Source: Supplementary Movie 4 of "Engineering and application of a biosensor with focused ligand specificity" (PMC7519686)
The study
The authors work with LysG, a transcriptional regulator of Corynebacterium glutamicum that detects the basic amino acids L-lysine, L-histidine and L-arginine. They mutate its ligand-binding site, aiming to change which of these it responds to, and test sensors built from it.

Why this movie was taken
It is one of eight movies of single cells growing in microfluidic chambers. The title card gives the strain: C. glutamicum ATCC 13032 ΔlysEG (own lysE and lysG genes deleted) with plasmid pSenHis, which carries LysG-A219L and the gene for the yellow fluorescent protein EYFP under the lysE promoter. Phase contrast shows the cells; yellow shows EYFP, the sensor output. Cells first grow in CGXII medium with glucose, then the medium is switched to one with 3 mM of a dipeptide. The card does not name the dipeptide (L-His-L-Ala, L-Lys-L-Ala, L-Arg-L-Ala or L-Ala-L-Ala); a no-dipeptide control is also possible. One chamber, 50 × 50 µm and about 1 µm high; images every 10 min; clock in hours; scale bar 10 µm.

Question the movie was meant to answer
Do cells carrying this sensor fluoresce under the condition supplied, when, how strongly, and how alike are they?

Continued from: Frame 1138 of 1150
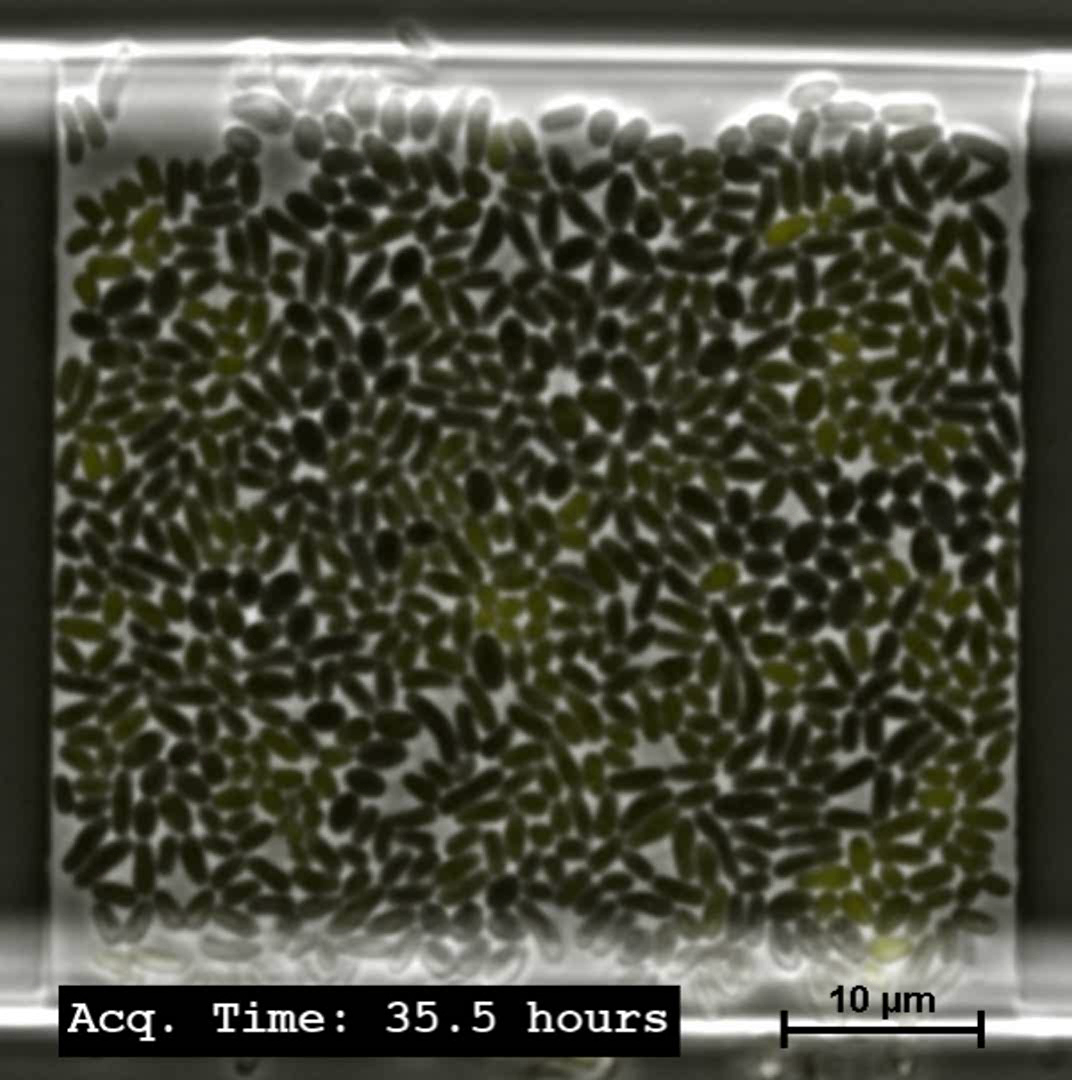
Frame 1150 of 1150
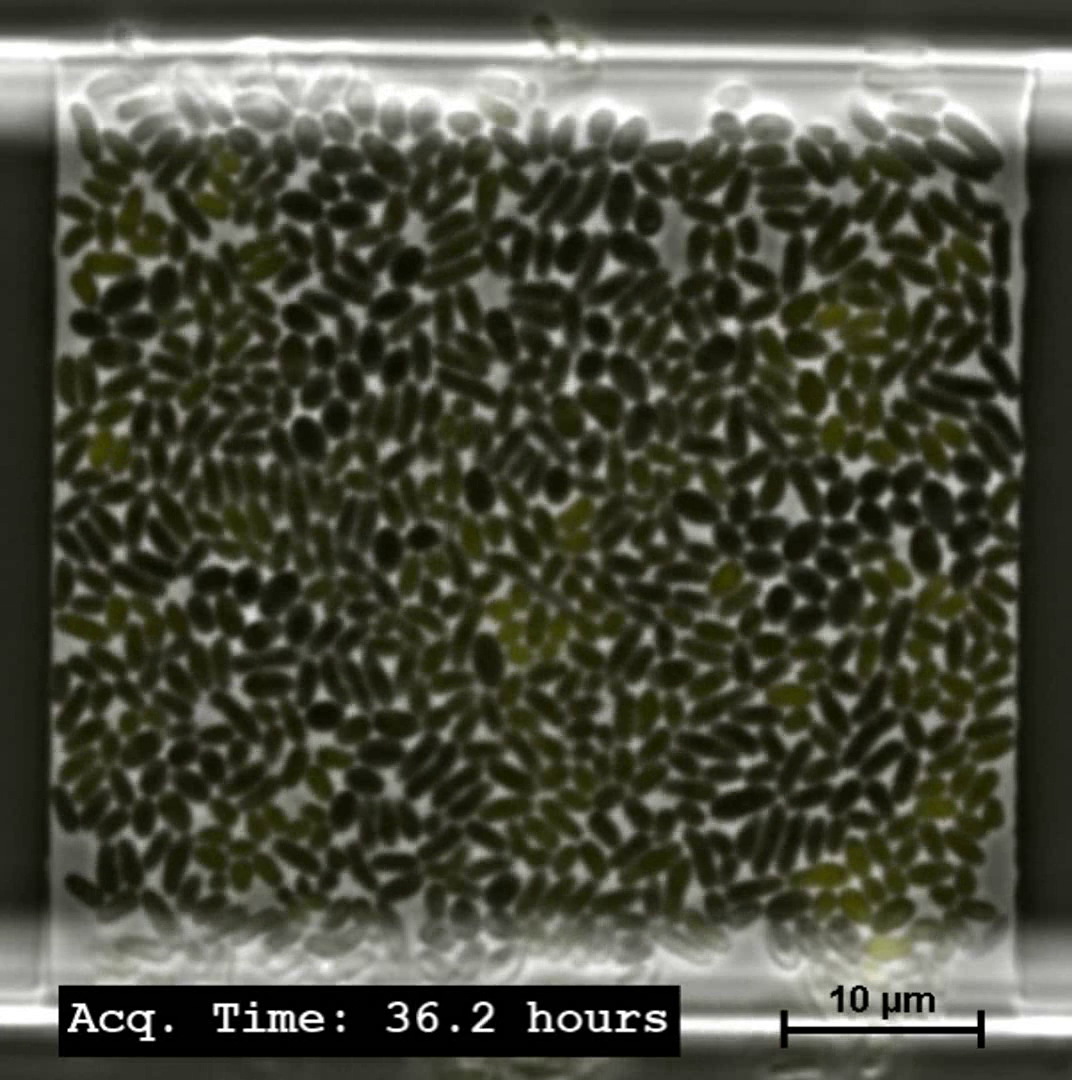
The Lys-Ala-fed population ends as a mosaic: growing cells keep refilling and leaving the chamber around anchored, swollen neighbours. Between 35.5 and 36.2 h the upper-left breach and several holes in the lower half close, and short side-by-side stacks of slender rods appear there, as division plus repacking would produce. Outflow continues: the bright responder I had followed toward the upper opening and its small partner are gone, probably flushed out, and a few moderately bright cells from the left appear to have been carried toward the same margin. Many plump dark cells hardly move.

Responders in the middle and near the lower-right corner remain visible, without clear brightening. About 21 h after the presumed switch, EYFP is thus still weak and uneven. The likeliest reading is that A219L leaves LysG a residual, poor response to lysine, with division, washout and cell-to-cell differences shaping how much EYFP is seen. Intracellular lysine was not measured, so limited uptake or hydrolysis in dark cells cannot be excluded.

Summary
LysG-A219L is the only LysG in these cells, and when it binds a ligand it drives EYFP from the lysE promoter. Without the LysE exporter, lysine released from imported Lys-Ala should stay inside.

On glucose, the founders doubled about every 1.7 h with no visible EYFP and merged into one sheet by about 9.4 h. The sheet filled the chamber by about 11.8 h, lost about a fifth of its area between 12.1 and 12.4 h, probably by expulsion, and had regrown by 13.8 h.

Lys-Ala probably arrived at about 14.8 h. EYFP first rose above baseline at 17.5-17.8 h, involved almost every cell by 20.8 h, climbed slowly until about 25-26 h, and then held a weak, uneven plateau to 36.2 h. Trapped lysine probably activates the mutant regulator poorly, while growth dilutes EYFP and outflow removes some bright cells. Many cells swelled and some became nearly immobile, yet others kept dividing, so lysine stress, if that is the cause, was at most partial.

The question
Under Lys-Ala the cells do fluoresce, but late, weakly and unequally. They are dark at 14.8 h (frame 583), very faint about 3 h after the presumed switch and in more than half of the cells by 18.8 h (frame 688), and unmistakable by 21.5 h (frame 760). The rise is population-wide but small; a minority stand out beside dimmer neighbours (frames 940 and 1150).

The companion movies make this readable. The same strain stays dark with Ala-Ala, so the weak signal probably depends on lysine. With His-Ala it becomes roughly 13 times brighter, and with Arg-Ala roughly 9 times, starting within 1-2 h. The same host with pSenLys on Lys-Ala is about 12 times brighter, so poor uptake or hydrolysis of Lys-Ala is unlikely to explain the weak output for most cells. A219L therefore seems to cost the sensor most of its lysine response while sparing histidine and, notably, arginine. These ratios assume equal display settings, and the brightest cells saturate, so they are approximate. Each condition is one chamber, and intracellular lysine is unknown. pSenLys shows a similarly faint signal even with Ala-Ala, so small signals should be compared only within one sensor.

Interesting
1. Swollen, mostly dark cells hold their positions from about 28 to 36 h while rods slide past. Similar oval, dim cells appear with Lys-Ala in pSenLys and with Arg-Ala, but not obviously with His-Ala or Ala-Ala. Swelling may thus follow accumulation of the amino acids that LysE would export, rather than this sensor's plasmid; I am confident of the anchoring and moderately sure of the link. Restore lysE, vary chamber height, and add a viability dye.

2. Bright cells occur as pairs and small groups, two partners stayed bright after separating by about 9 µm, and a bright rod and a bright group near the middle kept most of their signal through division. Inherited plasmid load, uptake capacity or carried-over EYFP could explain this; I am moderately sure inheritance matters. Track lineages with a constitutive second reporter on the plasmid, or integrate the sensor in the chromosome.

3. Short cells formed a band midway between the openings at 14.8 h, which had largely faded by 18.8 h. Nutrient depletion in the middle, relieved when outer cells consumed less, is plausible but uncertain. Middle cells also enlarge somewhat with Ala-Ala, although a size gradient remains there, so lysine may not be the only cause. Map single-cell growth rates while varying glucose and chamber depth, with a switch to dipeptide-free medium as control.

